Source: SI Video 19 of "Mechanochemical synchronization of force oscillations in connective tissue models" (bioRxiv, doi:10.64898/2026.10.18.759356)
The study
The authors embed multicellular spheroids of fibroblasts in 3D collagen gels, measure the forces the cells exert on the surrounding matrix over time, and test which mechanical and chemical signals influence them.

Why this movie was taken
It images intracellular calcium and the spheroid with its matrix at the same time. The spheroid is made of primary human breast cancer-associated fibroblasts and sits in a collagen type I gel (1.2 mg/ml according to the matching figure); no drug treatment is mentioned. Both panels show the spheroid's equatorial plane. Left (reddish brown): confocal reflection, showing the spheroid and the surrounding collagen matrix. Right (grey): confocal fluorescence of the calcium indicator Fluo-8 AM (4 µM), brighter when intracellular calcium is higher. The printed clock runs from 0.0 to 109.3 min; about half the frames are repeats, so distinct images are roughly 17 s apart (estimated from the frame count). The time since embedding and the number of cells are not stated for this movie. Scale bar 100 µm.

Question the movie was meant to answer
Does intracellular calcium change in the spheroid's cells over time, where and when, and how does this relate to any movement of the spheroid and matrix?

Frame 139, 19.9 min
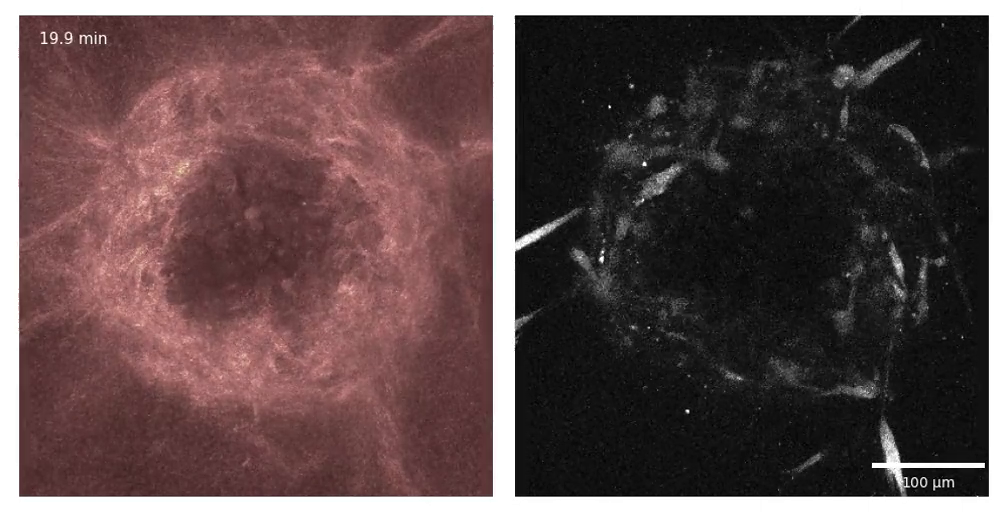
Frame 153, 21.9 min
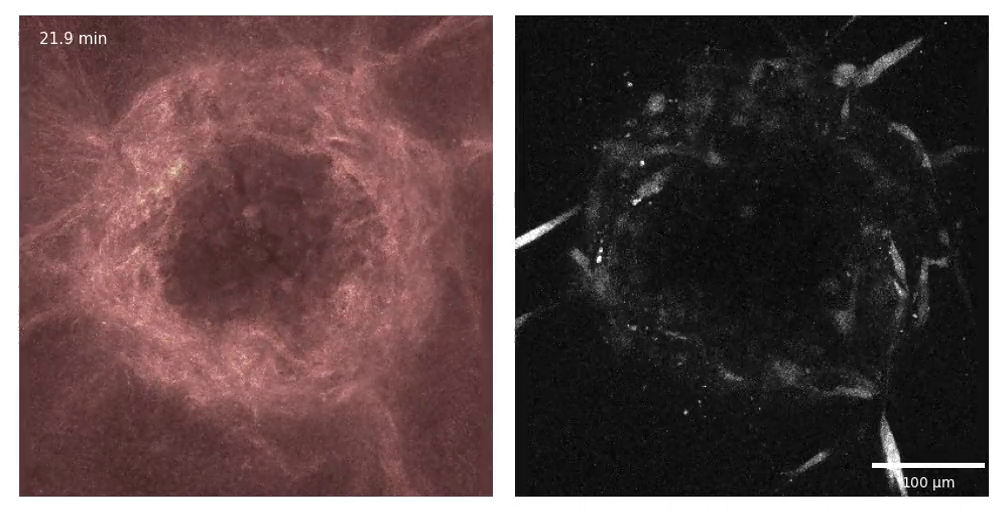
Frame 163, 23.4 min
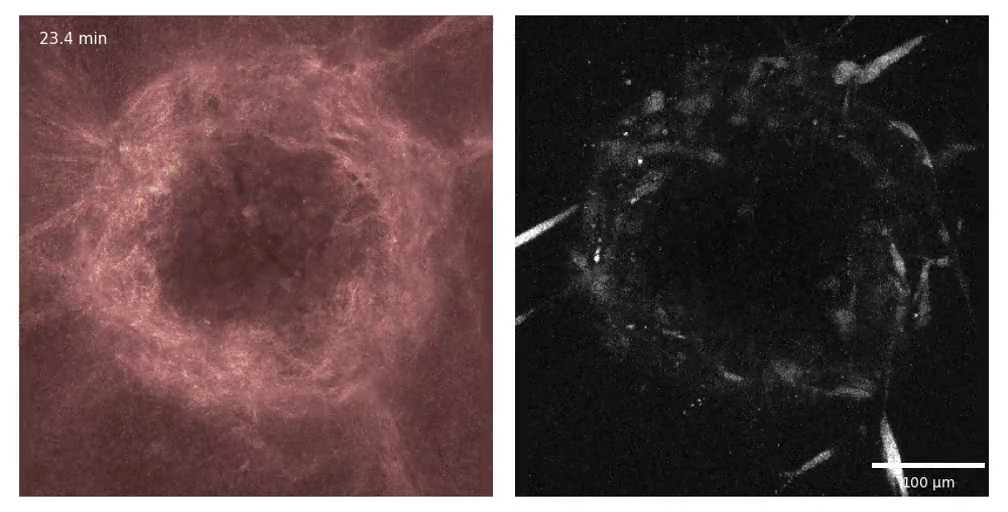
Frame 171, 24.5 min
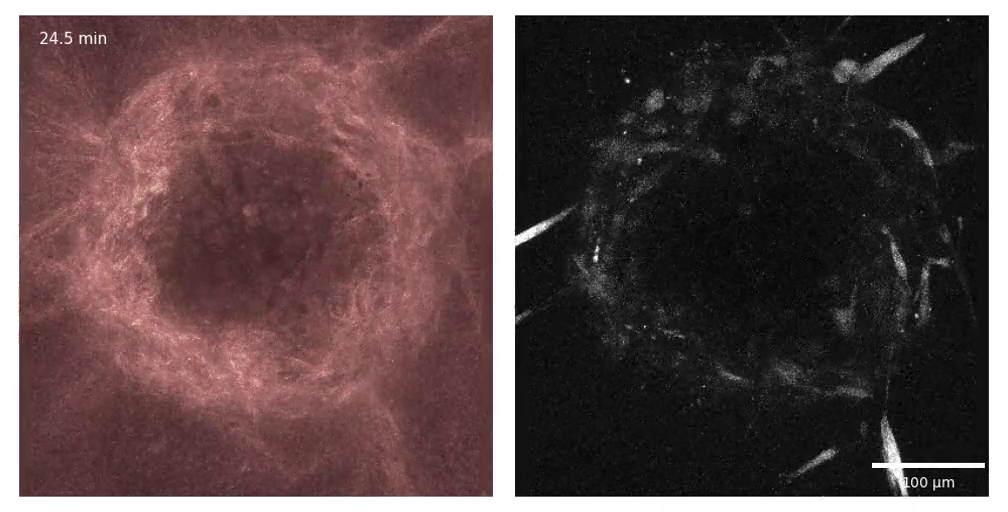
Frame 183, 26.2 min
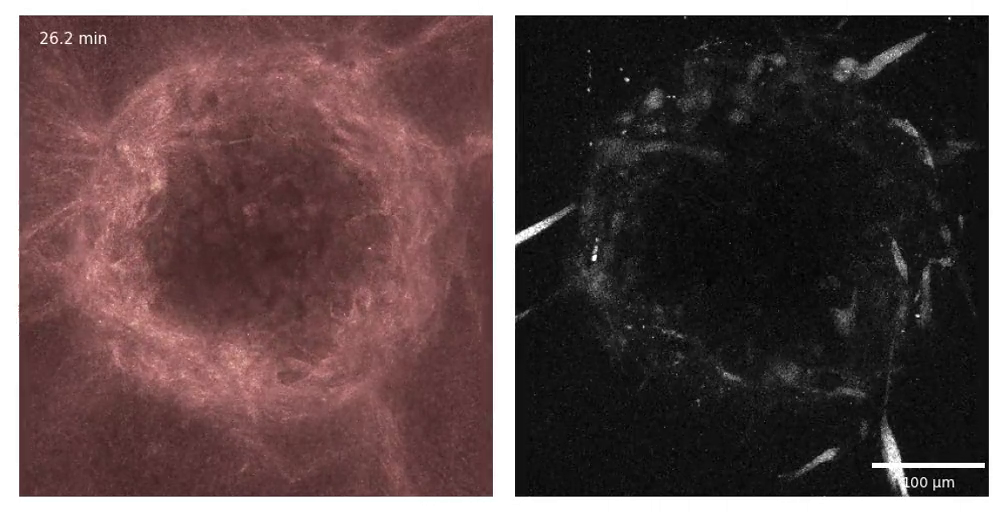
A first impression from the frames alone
The two bursts travel around the shell in nearly the same order, suggesting a fixed start region. In bursts about 33 min apart, the upper-left and top shell cells brighten first, then both flanks, then the lower-left flank cell, at a few µm/s along the left side, with several of the same cells taking part. This suggests a reproducible trigger zone and a coupled path. Gap junctions, ATP or a travelling loss of tension could carry it; the speed fits more than one. With only a few samples per burst and one plane, the true origin may lie elsewhere.

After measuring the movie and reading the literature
Two calcium bursts partly share a path
In one ball of tumour fibroblasts, both calcium bursts lit the upper-left arc first and then the left-side cells in the same order, but a shared start this close would happen by chance about one time in four, and the right side changed order, so a fixed start region is not shown.

The claim needs two tests: that cells fire in the same order, and that the start repeats more than chance. The first passes in part; the second does not.

Two spheroid-wide calcium bursts, 33.4 min apart, stand far above everything else in this movie. Both light the upper-left and top arc first, then left flank, then the lower-left node. Over 16 spots that fire in both, 79 of 90 untied pairs keep their order (rho 0.77, p 0.0005), and no pair of 31 quiet windows matches that. But choosing spots by burst 2 alone gives 0.37 (not significant), the strictest cut gives 0.51 with 8 spots (not significant), and neighbouring spots are not independent. On the right, one bright cell fires after its neighbour in the first burst and before it in the second, one cell fires once, and the lower edge weakens. The left-side wave runs at about 206 µm/min, then 103.

Starts fitted separately in each burst lie 40-45 degrees apart; random starts would come this close about one time in four, and at the strictest cut the burst-2 start cannot be fitted at all. With two bursts, a trigger zone is not shown. The first sample already covers 130 µm, so the true origin may lie out of plane.

Elsewhere the picture is mixed. In the microtissue movie one cell group starts 2 of 2 waves, with a slow rise before the second. For mechanical waves, 19 of 28 fitted pulses start within 45 degrees of the mean in the 64000-cell spheroid, stable across sector halves; 14 of 24 in the 32000-cell one, weaker with stricter fits; and 7 of 19 in the 16000-cell one, which is no preference. One spheroid per size was counted, and drift makes the p values optimistic.

Matrix relaxation becomes large only after calcium, although a few tenths of a micrometre of early motion remain. What carries the wave is untested here; the paper's drug data do not image order.

The paper shows one burst in Fig 7d and fits a start angle per mechanical pulse, but does not compare starts between pulses in the text and figures I read. Regional but drifting starts are known in islets and repeated starts in cochlea. What remains is a modest lead in fibroblasts. The cheap next step is for the authors to plot their existing per-pulse start angles over time.

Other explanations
1. Random start that overlapped once: chance about 0.24-0.26, about 40% likely. For: 16000-cell spheroid has no preferred side. Against: SI 20 and the 64000-cell spheroid reuse starts.

2. Origin out of plane, with the arc being where the wave surfaces: about 50%, can coexist with the others. For: 130 µm of arc in one sample; right flank simultaneous in burst 2. Needs volumetric imaging; cannot be run.

3. Travelling loss of tension triggers calcium: about 10%. Sector displacement is at most about 0.4-0.5 µm before the bursts are under way and reaches 5-7 µm on the top and left over the next 5 min. Against my reading: small outward motion (0.1-0.4 µm) is already present at 0 and 45 degrees around burst-1 onset, so a small early mechanical cue is not excluded.

4. Same cells always visible because they load dye well: explains repeat membership, not order.

5. Focus, motion or splice artefact: under 5%. Brief transients return to baseline; motion dipoles come later; no repeated images.

Gap junction, ATP and Piezo1 cannot be told apart here; block, apyrase and ablation tests cannot be run. The paper's Gap27 data (ED Fig 21) change pulse rate and size but do not image wave order.

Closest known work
Nearest in behaviour: PMC11820133 (opened), 3D islet calcium: peripheral leaders, about 60% of early cells kept between oscillations, wave axis changing substantially in 57% of 25 islets. Same: regional but drifting start. Differs: endocrine cells, many waves, whole volume.

PMC6312409 (opened): cochlear slow waves, 1.4-2.5 µm/s, gap-junction dependent, 'initiated repetitively, often from the same site'. Same idea and similar speed; epithelial supporting cells.

PMC3653915 (opened): myofibroblast calcium oscillations, periods 65-84 s by stiffness; no wave order in passages read.

PMC13738475, source preprint (read under its DOI): same wave, burst 1 only.

PMC10027448 (title and abstract opening only, not opened): beta cell wave initiators.

What is left as new: comparison of start and order between successive waves in fibroblast collectives; small and not conclusive.

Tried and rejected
Rejected: 'same order around the shell' (11 of 90 untied pairs disagree, 3 clear exceptions on the right); a constant speed; a third comparable burst (events at 41, 57 and 88 min are small and not spheroid-wide). My first report used the order correlation against quiet windows as support for a trigger zone; that null tests order given firing, not whether the start repeats, so I added the start-angle test, which came out weak. Quiet-window noise overlaps the spot threshold. Tracking failed once on a software argument and was rerun. Mechanical angles come from displayed colours; in the 64000-cell panel 2 of 24 sectors were cut by the overlay, and 7 of 35 pulses failed the fit.

